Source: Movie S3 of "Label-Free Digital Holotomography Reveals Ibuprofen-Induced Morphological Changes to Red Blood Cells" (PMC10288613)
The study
The authors use label-free digital holotomographic microscopy to follow living red blood cells while ibuprofen solutions of different concentrations (0.25 to 3 mM) are added, and measure cell shape, size and refractive index.

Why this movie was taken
It is one of a concentration series. Fresh finger-prick blood from a healthy donor was diluted in PBS and the cells settled on the bottom of a dish at 25 °C. Ibuprofen in PBS (50 µl into 250 µl) was added about 40 s after recording began. The concentration here is uncertain: the main text implies 1 mM, the supplementary list says 1.5 mM. There is a single greyscale panel with no stain; brightness should reflect refractive index, which in these cells depends mainly on haemoglobin. Whether it is a slice or a projection is not stated. Tomograms were taken every 2 s over 20 min; no clock is printed. Scale bar 10 µm; field about 90 µm wide.

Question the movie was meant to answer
What happens, if anything, to the shape, outline and refractive index of the cells after ibuprofen is added, and how do they look over the rest of the 20 min?

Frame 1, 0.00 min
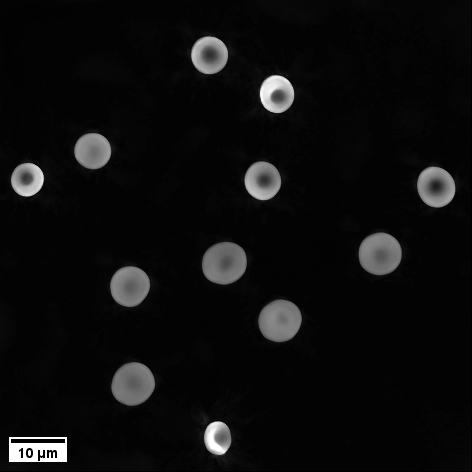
These are mature human red blood cells, which have no nucleus or organelles: each is a bag of concentrated haemoglobin bounded by a lipid bilayer pinned to a spectrin-actin skeleton. Surplus membrane area for the enclosed volume lets the cell rest as a biconcave disc. Its outline depends on the area balance between the bilayer's two leaflets, on skeletal elasticity, and on ion and water balance. Ibuprofen is a mostly anionic amphiphile at this pH. In other work, such molecules that lodge in the outer leaflet expand it and push discocytes toward crenated echinocytes, so the experiment tests whether membrane shape yields and whether haemoglobin stays inside.

Before the drug, all twelve cells have smooth edges without spicules, and their strong signal against the dark PBS shows that they retain haemoglobin. The population is already mixed. Six cells, mostly about 7–8 µm wide, are even discs with a shallow centre; four narrower ones have a deep central dimple and brighter rim. One has an off-centre pit, and the smallest, with a bright crescent, looks cup-shaped (stomatocyte-like) or tilted. The brighter cells may be thicker, or may hold denser haemoglobin as older cells do; if this is a projection, thickness alone could explain much of the difference.

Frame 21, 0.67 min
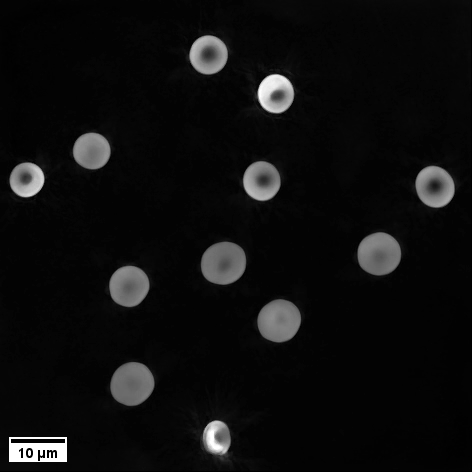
For most of this interval the red cells hold a steady resting shape, as expected while the spectrin skeleton, bilayer and cell volume are in balance. The discs and dimpled cells keep smooth, spicule-free outlines, and no cell dims in a way that would suggest haemoglobin loss. This stability shows that settling on the dish in PBS does not by itself crenate these cells within 40 s.

The first departure comes only at the end, about when ibuprofen is added. All twelve cells become wider, the six shallow discs by about 0.1 µm and the dimpled and cup-like cells by about 0.2 µm. The pit of the off-centre cell becomes a flatter oval, and the small cup-like cell's bright crescent breaks up. All the cells also shift together by about 0.16 µm, so fluid disturbance or a focus change at addition probably explains part of this. An early flattening as the membrane first takes up drug is equally possible, because the cells with dimples widen most; one time point cannot separate the two.

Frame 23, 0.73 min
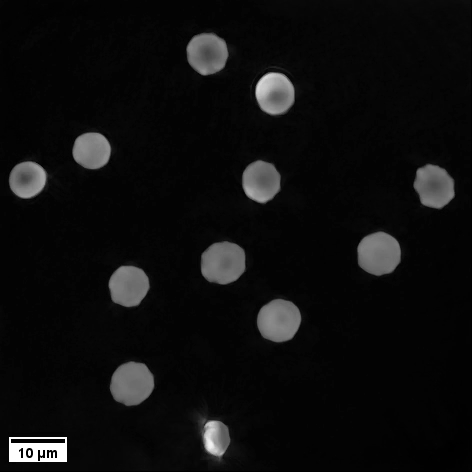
The red cells are starting to crenate, crossing from discocyte toward early echinocyte within about 4 s. Most outlines turn from smooth to polygonal, with blunt corners a few micrometres apart. The dimpled cell farthest right is already scalloped, while the small dimpled cell at the far left stays nearly round. The dimpled cells also widen by a further 0.2–0.6 µm as their dimples become shallow and their bright rims dim, whereas the flat discs change width by less than 0.1 µm.

Such speed fits a physical membrane response. Probably ibuprofen anions enter the outer leaflet and expand it relative to the inner one; the bilayer bends outward while the spectrin skeleton resists, dividing the bend into many small bumps. A local pH or osmotic change during mixing could contribute. The dimming, alongside filling centres, suggests redistributed thickness or a focus shift more than haemoglobin loss.

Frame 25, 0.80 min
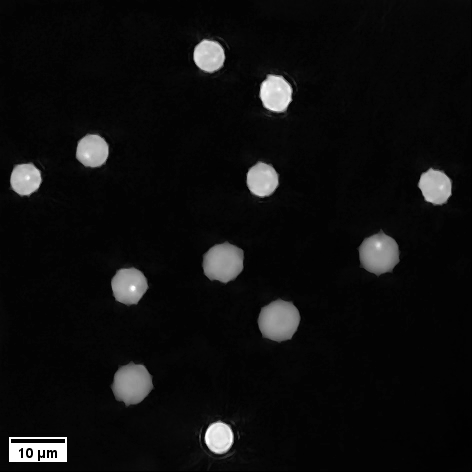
The red cells are now passing from early crenation toward sphero-echinocytes, out of step with one another. Six in the upper half, including the lagging far-left cell, lose their remaining dimples, shrink from about 7–7.7 to about 6 µm wide and brighten, all within 4 s. The five flat discs below narrow less, by 0.5–0.9 µm, but their blunt corners sharpen into short spicules; bright spots on some are probably spicules facing the viewer. The small cup-like cell becomes a round, very bright body without obvious spicules.

A typical 90 fL red cell would make a sphere about 5.6 µm across, so rounding at nearly constant volume could explain both narrowing and brightening; water loss is possible but not required. The signal summed over most cells returns close to its resting value, so the earlier dimming was probably not haemoglobin loss.

Outer-leaflet expansion probably continues to drive this. One flat disc rounds with the dimpled cells, so resting shape alone does not set the timing; uneven drug arrival may contribute.

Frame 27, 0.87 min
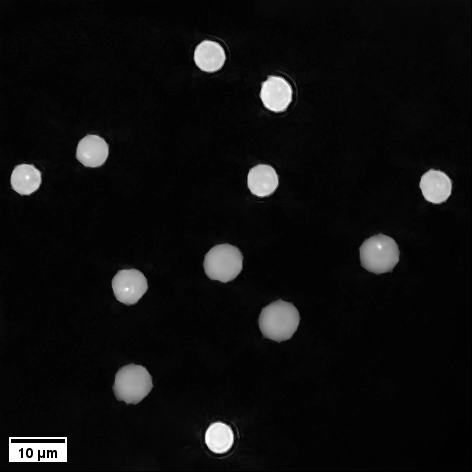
The red cells are moving further along the sphero-echinocyte path: the main rounding is over, and their spicules are now being reduced. The compact upper cells stay about 6 µm wide but lose most of their projections and brighten somewhat, while one keeps a clear corner. The wider, dimmer cells, now about 6.4–7.3 µm across, lag behind; their sharp spicules shorten to low points, including the tallest one on the right-hand cell, with only slight narrowing.

This is unlikely to be recovery, because no dimple returns. In other work, the last echinocyte stage is a sphere carrying only small sharp projections (PMC6474605), and the compact cells probably approach it as the outer leaflet keeps expanding. A near-sphere of normal volume needs far less membrane than a disc, so the surplus probably sits in projections too fine to resolve, or is shed as vesicles, though none are visible. Spicules turning out of view could contribute. Retained brightness without widening argues against major swelling or haemoglobin leakage so far.

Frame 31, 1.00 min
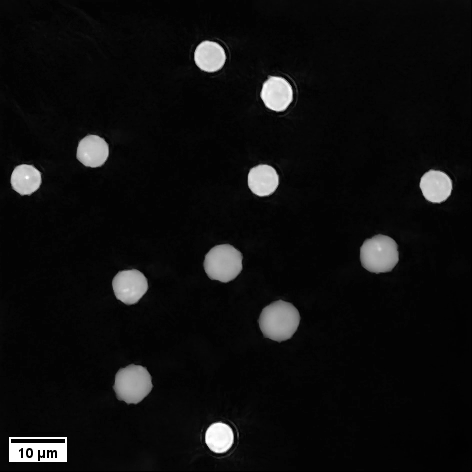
The red cells have slowed sharply: after changing shape within seconds, they now settle along a graded series of echinocytic shapes. The compact cells stay about 6 µm wide and equally bright, most of them nearly spherical, with only slight smoothing of their edges, while the wider cells keep a dimmer, flatter form at about 6.3–7.3 µm. The wider cells still contract a little, by about 0.05–0.15 µm, and brighten slightly as they do. The right-hand wide cell changes most, its remaining facing points becoming lower as the bright spot on its face fades. That spot was probably a viewer-facing spicule that is now shrinking or moving. The lowest wide cell still has clear short points.

This slowdown probably means that drug uptake into the outer leaflet is nearing a balance with the surrounding solution. The persistent spread may then reflect differences in membrane area, volume or skeletal stiffness between cells, although incomplete mixing remains possible. No cell swells, dims overall or regains a dimple, so neither lysis nor recovery is evident.

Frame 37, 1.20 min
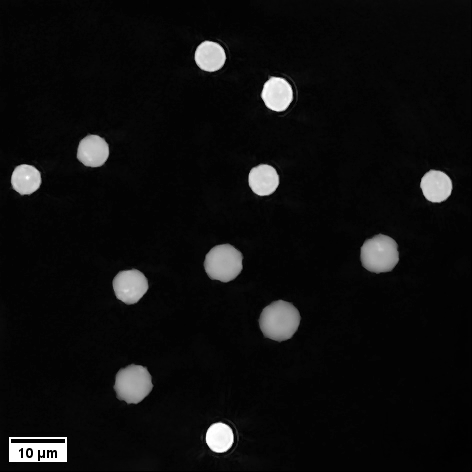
The red cells are still drawing in slightly, although their overall forms hold. Over these 12 s nearly all narrow by a few hundredths of a micrometre, the top and smallest cells by about 0.1 µm; only the broadest does not. The contraction has therefore slowed rather than stopped. The edges of the brightest cells also sharpen, so a small focus change may exaggerate it. The six compact cells stay bright and the wider cells dimmer, with the lowest one keeping its short points. A bright spot on the far-left cell and those on the leftmost wide cell, probably viewer-facing spicules, keep their places. The cells are therefore not rolling, and those bumps are probably held by the spectrin skeleton resisting an outer leaflet that is no longer expanding quickly.

If uneven mixing alone explained the lag of the wider cells, they should be catching up by now, and they are not; lasting differences in membrane area, volume or stiffness look somewhat more likely. Retained brightness without widening gives no sign of swelling, haemoglobin loss or recovery.

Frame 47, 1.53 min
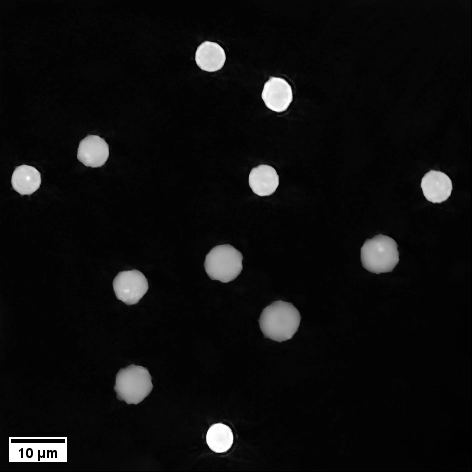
The red cells keep their crenated forms while a slow contraction tails off, about 50 s after ibuprofen was added. Over these 20 s every cell narrows by no more than about 0.1 µm, with the smallest cell changing most and the wider cells by only a few hundredths of a micrometre. Probably the membrane is making its last adjustment to drug uptake, though sharpening edges on the brightest cells mean that focus may contribute. The wider, dimmer cells do not catch up with the compact ones, which further weakens delayed drug arrival as the cause of the spread and favours lasting differences between cells.

The cells' surface relief is stable. The far-left cell keeps its bright spot, probably a viewer-facing spicule, and the lowest wide cell keeps its low points. The angular compact cell near the top still has its corner and measures about 5.5 by 6.4 µm, so it remains an ovoid rather than a sphere. Such persistent bumps suggest a mechanical balance between an expanded outer leaflet and the resisting spectrin skeleton. With no swelling, dimming or returning dimple, the cells show neither haemoglobin loss nor recovery.

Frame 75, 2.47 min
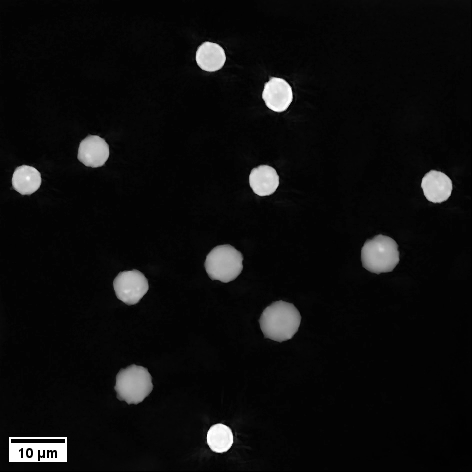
The red cells remain crenated for nearly another minute, now about 1.8 min after ibuprofen was added, and reach about their most compact state. Every cell narrows only a little further, by about 0.02–0.1 µm, so the contraction that followed crenation is nearly spent. Most viewer-facing bumps hold their places, and the lowest wide cell still carries its ring of short points. The dark rings around the brightest cells fade meanwhile, so focus may account for some of the narrowing. Slight brightness changes in the two brightest cells are too small to read as haemoglobin loss.

This persistence says something about the drug's location. In other work, the uncharged form of such weak acids crosses bilayers quickly; if ibuprofen then filled both leaflets equally, crenation should relax, yet no dimple returns. Probably the anion stays enriched in the outer leaflet because the inner one carries negatively charged phosphatidylserine, so the area mismatch lasts. A brief mixing disturbance now looks an unlikely sole cause, although a sustained change in bath pH or osmolarity would also hold the shape.

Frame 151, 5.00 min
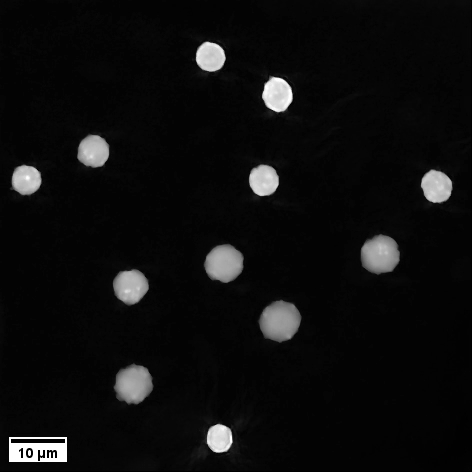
The red cells stop contracting and begin to roughen together, over minutes rather than the seconds of the first response. The broadest cell widens by about 0.1 µm and becomes more angular, with clearer corners along its lower edge, and the lowest carries coarser, more uneven points. On the right-hand wide cell, the single viewer-facing bump is replaced by about four fainter ones. The compact cells join in: the far-right cell's edge becomes bumpier, and faint mottling appears on the faces of the far-right, middle and off-centre cells.

Small bumps are probably merging into resolvable spicules as the spectrin skeleton yields to sustained bending. A small fall in leaflet mismatch, as some ibuprofen crosses to the inner leaflet, would act in the same direction and could explain why many cells change together, but is unproven. No dimple returns.

Most cells also dim slightly. The smallest looks dimmer inside, with a brighter rim, mainly at the end. It narrows slightly rather than swelling, so a focus or reconstruction change is as likely as early haemoglobin loss.

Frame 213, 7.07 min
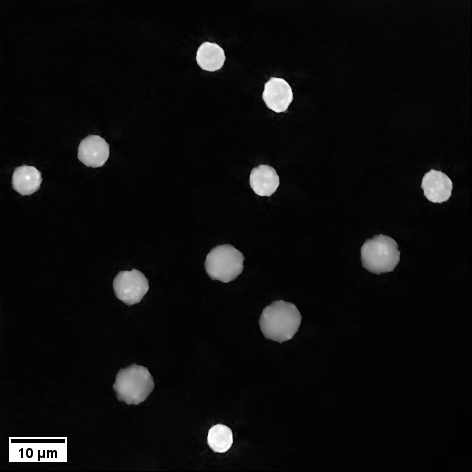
The red cells keep coarsening their crenation, compact and wide cells alike. The lowest wide cell changes most: its points grow more prominent, bumps appear on its upper face, and its mean width rises from about 6.8 to 7.0 µm while its body dims. The broadest and leftmost wide cells each widen by about 0.1 µm. The compact cells scarcely change size, but bumps on the faces of the far-right, middle and far-left cells become clearer.

One spicule visibly migrates. On the compact cell that began as a shallow disc, a viewer-facing bump holds still until about 6.3 min, then moves roughly 0.6 µm toward the centre of the face while a neighbouring bump stays near the edge. The cell is therefore not rolling; the spectrin skeleton probably gives way locally beneath that bump.

Larger spicules with slight broadening fit a small step back along the echinocyte path, perhaps as some ibuprofen crosses to the inner leaflet. Skeletal creep is an equally good explanation, and no dimple returns. The smallest cell's interior fluctuates without swelling, which favours focus or reconstruction over haemoglobin loss. No cell shows lysis.

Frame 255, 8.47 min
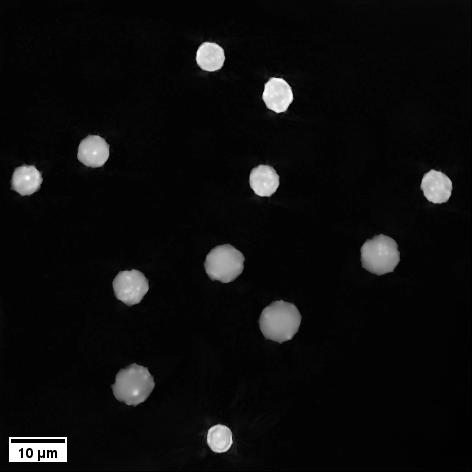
The lowest wide red cell is spreading and concentrating its crenation into fewer, larger spicules. This is the fastest slow-phase change so far: over about 80 s its mean width rises from 7.0 to 7.3 µm, about 0.2 µm per minute. One bump on its face brightens into a distinct spot, probably a spicule growing toward the viewer and filling with haemoglobin-rich cytoplasm, and a point on its left edge sharpens and reaches outward. The cell's body dims by about 8%, but the signal summed over the whole cell stays the same, so the cell is probably becoming flatter rather than losing haemoglobin. On the leftmost wide cell, the bumps separate without much change in size, and bumps on several compact cells become slightly more distinct.

A fall in leaflet mismatch would favour both broadening and larger spicules; yielding of the spectrin skeleton, with small bumps merging to lower bending and stretching energy, would do the same. The compact cells do not widen measurably and no dimple returns, so general drug redistribution remains unproven.

The smallest cell dims inside again, mainly at the end, without swelling; with its earlier fluctuations, this is weak evidence for haemoglobin loss.

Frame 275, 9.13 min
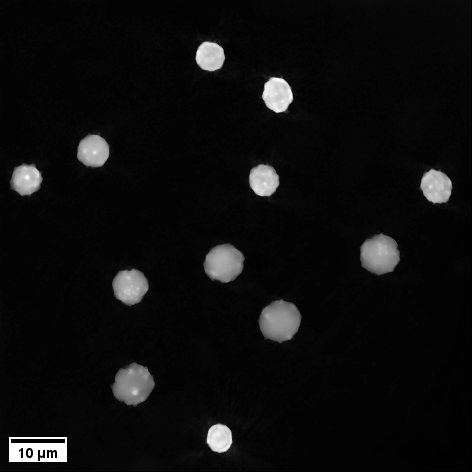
The red cells hold their crenated shapes while the coarsening slows, about 8.5 min after ibuprofen was added. The lowest wide cell still widens, but by only about 0.05 µm in these 40 s, less than half its previous rate. Its viewer-facing spicule keeps about the same place and brightness, as does the sharp point on its left edge, so that spicule has stopped growing while the body relaxes a little further. The right-hand wide cell and the far-left compact cell widen by a few hundredths of a micrometre, and the far-left cell gains a faint bump near its edge. Probably each cell's spectrin skeleton yields at its own time rather than all retreating steadily toward the disc; no dimple returns.

The smallest cell's interior brightens again with almost no change in size. This second recovery argues that its dimming at 8.47 min was not haemoglobin loss, since lost haemoglobin could not return; focus or reconstruction is the likelier cause. None of the twelve cells shows lysis.

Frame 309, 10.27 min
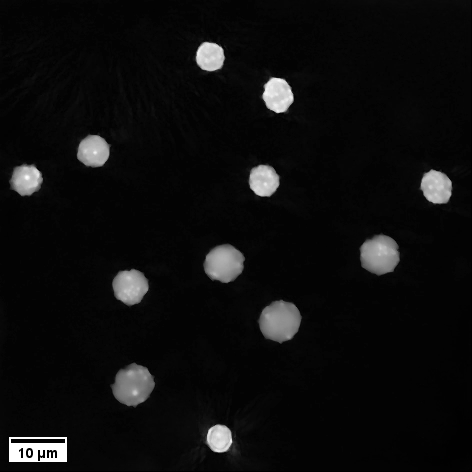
The red cells continue to coarsen their spicules, about 9.6 min after ibuprofen was added, with several cells changing at once. The far-left compact cell, smooth-edged until recently, now has a scalloped outline and a new bright bump near one edge. The lowest wide cell widens by nearly another 0.1 µm, and the bumps on its upper face brighten while its large viewer-facing spicule and left-edge point persist unchanged. The right-hand wide cell gains a bump near its margin. All twelve remain, and no dimple returns.

Coarsening spread across compact and wide cells is what a slowly falling leaflet mismatch should produce, as some ibuprofen crosses to the inner leaflet. Slow yielding of the spectrin skeleton under constant mismatch would look much the same, and the staggered timing between cells may reflect differences in stiffness or membrane area. If the drug is redistributing, it has not done so enough to restore a disc.

The smallest cell's interior brightens, then dims again inside a bright rim, without swelling. This repeated fluctuation still points to focus or reconstruction, not haemoglobin loss.

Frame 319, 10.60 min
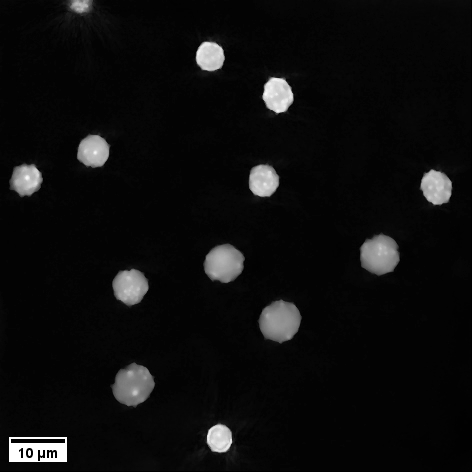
The resident red cells stay crenated, while a thirteenth cell drifts in at the edge of the field near the upper-left group. It is first a blurred glow, then within about 8 s a brighter, sharper body with a bumpy surface, shifting about 3 µm sideways as it enters. Its neighbours keep their places, so this is one loosely held cell carried by slow fluid motion, not a shift of the whole dish. It is probably also sinking into focus.

Its bumpy surface suggests that it too is crenated, and its strong signal that it retains haemoglobin, but only part is visible and its history is unknown. A crenated cell touches the dish mainly at its spicule tips, so weak adhesion probably lets it move. Among the residents, the far-left cell's edge becomes a little more scalloped, continuing the slow spicule growth already under way there. No resident shows swelling, returning dimple or lysis, and the lowest wide cell's spicules change no more than flicker.

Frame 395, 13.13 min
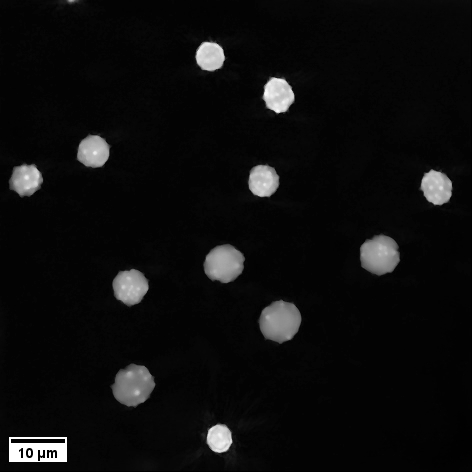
The red cells finish most of their slow roughening in this interval, about 12.5 min after ibuprofen was added. The far-left compact cell gains a third strong bump on its face, widens by nearly 0.1 µm and becomes more deeply scalloped, while the middle and far-right compact cells show a clearer pattern of several bumps. On the lowest wide cell, which has almost stopped widening, the viewer-facing spicule shifts about 0.3 µm toward the right-hand side while the bumps on its upper face stay nearly put. The spicule is therefore moving or tilting on its own rather than the cell rolling. Bumps on the leftmost wide cell separate into more distinct spots, and one on the broadest cell becomes a little clearer.

This is probably the spectrin skeleton yielding locally, perhaps helped by a small fall in leaflet mismatch. No dimple returns, so it is not recovery. Cell bodies dim slightly at most as their bumps brighten, which fits redistributed thickness better than lysis.

The thirteenth cell moves almost wholly out of the field within about 28 s, then lingers as a sliver at the edge. It is loosely held, but was not simply carried inward by a steady flow.

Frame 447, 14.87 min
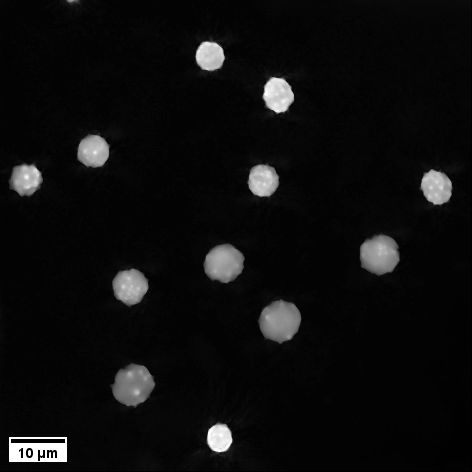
The red cells did not visibly change their crenated shapes over these 1.7 min, now about 14.2 min after ibuprofen was added. All twelve residents keep their widths, and the spicule facing the viewer on the lowest wide cell stays where it had crept to. Bumps on the leftmost wide cell and the right-hand wide cell differ only by about as much as the flicker. The creep at 13.13 min has therefore not continued, which fits a spectrin skeleton and outer leaflet near mechanical balance, with only occasional local yielding. The absence of any returning dimple suggests that the leaflet mismatch persists, probably with ibuprofen still present in the bath.

The smallest cell's interior brightens again at constant size, so haemoglobin is not draining from it, and no cell shows lysis. The thirteenth cell's visible sliver stays at the field edge throughout, so that cell has probably settled or caught on the dish and is no longer drifting freely.

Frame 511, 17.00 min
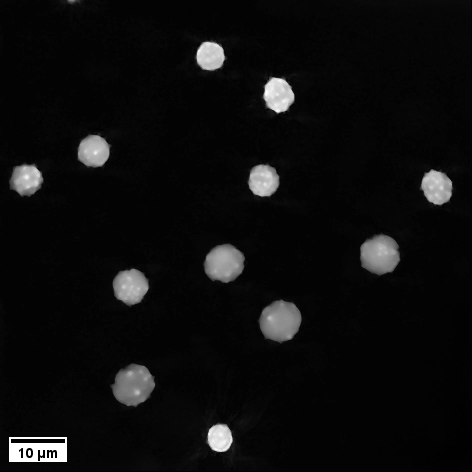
The red cells remain echinocytes about 16.3 min after ibuprofen was added, with only slight adjustment of their spicules. All twelve residents keep their widths and their order of brightness, and no dimple returns. On the broadest cell, the bump near its left edge becomes somewhat more distinct and perhaps shifts slightly inward, while its marginal points stay put. Probably the spectrin skeleton is yielding locally beneath one spicule, letting a little more haemoglobin-rich cytoplasm fill it; a small tilt of the spicule toward the viewer would look the same. The lowest wide cell keeps its established spicules, so this is not coordinated coarsening of the kind that a general fall in leaflet mismatch should produce.

The smallest cell again shows a dimmer interior inside a bright rim, at constant size and within its earlier fluctuations, so this is not evidence of haemoglobin loss. Neither lysis nor recovery is visible.

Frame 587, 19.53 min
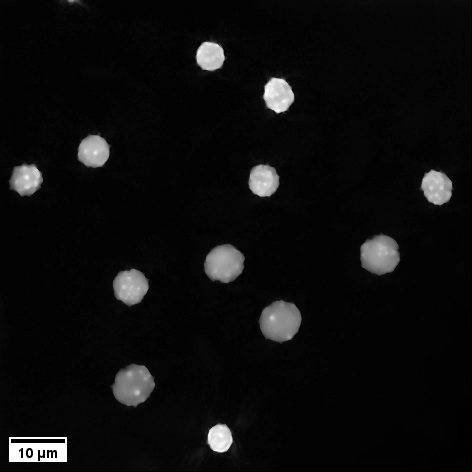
The red cells remain echinocytes almost 19 min after ibuprofen was added. All twelve residents keep their widths and relative brightness, and none regains a dimple. Only one change in relief stands out: the bump near the broadest cell's left edge becomes more distinct and sits about 0.4 µm further inward. The bumps on the right-hand wide cell, the lowest wide cell and the far-left and far-right compact cells hold their pattern. The general coarsening of earlier minutes has therefore ended, and what remains is local creep, probably the spectrin skeleton yielding beneath a leaflet mismatch that persists while the drug stays in the bath. Whether washing would reverse it was not tested.

The compact cells now carry many resolvable bumps on their faces and edges, which were much smoother at 1.00 min. Some of the membrane surplus that probably sat in fine projections then has been gathered into larger spicules.

Overall, the cells crenated within seconds, contracted slightly, then coarsened slowly without returning to discs. Retained signal without gross swelling argues against lysis or major haemoglobin loss, although without a PBS-only control this movie alone cannot assign the cause to ibuprofen.

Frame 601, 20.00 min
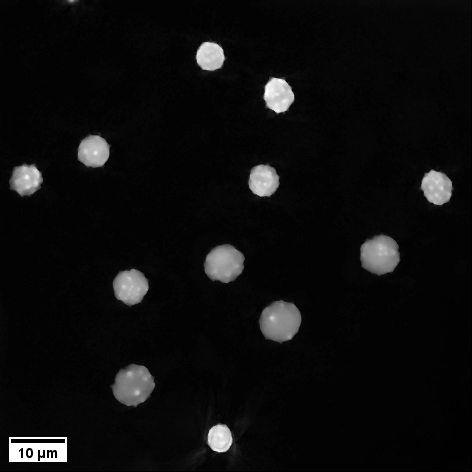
The red cells stay echinocytes through the last 28 s, about 19.3 min after ibuprofen was added, with no visible change in any body shape. All twelve residents keep their widths, and the facing spicules on the lowest wide cell and the inward-shifted bump on the broadest cell hold their places, so the slow creep seen earlier is undetectable over this short interval.

This stillness fits a spectrin skeleton balanced against a lasting leaflet mismatch, probably with ibuprofen still in the bath, though a sustained change in bath pH or osmolarity could hold the same shape. The smallest cell's interior dims slightly inside its bright rim at constant size, as it has reversibly done before, so it gives no good evidence of haemoglobin loss. Neither lysis nor return to the disc is visible, and the thirteenth cell's sliver remains at the field edge.

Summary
Red-cell shape reflects a balance between the two bilayer leaflets, the spectrin skeleton and cell volume. For about 40 s the cells stay smooth discs. At 0.67 min all twelve widen slightly; at 0.73 min they crenate, and by 0.80–0.87 min six of them round into bright bodies about 6 µm wide. Five wider cells shrink less and carry short points, and the smallest, cup-like cell also rounds. Ibuprofen anions probably expand the outer leaflet while spectrin resists, dividing the bend into spicules.

Two slow phases follow. Until about 2.5 min nearly all cells contract by a further few per cent, though sharpening focus may contribute. From about 2.5 to 13 min most cells coarsen: bumps appear, merge or migrate on compact and wide cells alike, and the wider cells broaden. The lowest wide cell changes most, from 6.8 to 7.4 µm mean width. After that the shapes barely change. All twelve residents remain crenated or rounded at 20.00 min, and none becomes a ghost.

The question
The movie answers the shape question clearly: smooth discs become echinocytes and near-spherical cells within seconds of addition (0.73–1.00 min), and none regains a dimple by 20.00 min, although spicules coarsen between.

The refractive index question is answered only partly. Cells brighten as they narrow, while the signal summed over most cells stays within about 10% of rest at 1.00 min, which favours redistributed thickness. Over the next 19 min summed signal falls by about 4–19% in eleven cells, and more in the smallest, whose signal flickers and reaches the display limit. Focus, shape or minor haemoglobin loss could explain this; the display is uncalibrated, but lysis is excluded in these cells.

The cause is not fully isolated, because no PBS-only addition is available and the dose is uncertain. Companion recordings help. Two earlier in the series, presumably at lower dose, crenate as quickly, but 4 of 10 and 6 of 10 cells show clear dimples again by 10 min. The 3 mM recording stays crenated. Initiation is therefore shared, while persistence probably depends on dose.

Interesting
1. Starting width predicts outcome. Apart from the small cup-like cell, cells up to about 7.3 µm wide become compact, including one shallow disc, while wider ones stay broad. The same trend appears at 3 mM, where the three widest, flattest discs stay above 7 µm at 1.00 min. Surface area, volume or cell age could set this. Test: density-fractionate cells and measure area and volume before dosing.

2. The lowest wide cell partly relaxes. It regains about half of its lost width and its body dims by about a fifth, while summed signal is steady from 5 to 10 min, so flattening is likelier than leakage there. It keeps large spicules. Drug crossing to the inner leaflet or skeletal creep could drive this; the cause is not shown. Test: volumetric tomography, osmotic controls and washout.

3. Crenation coarsens across most cells, each on its own schedule: the far-right cell from about 3–5 min, the lowest wide cell at 7–9 min, the far-left at 9–12 min. A spicule on one compact cell moves roughly 0.7 µm between 6.3 and 7.2 min. Staggered onset argues against focus drift alone. A falling leaflet mismatch, as the dimple recovery in other recordings suggests, or yielding spectrin could explain it. Test: a membrane dye with 3D imaging, comparing cells with stiffened skeletons.

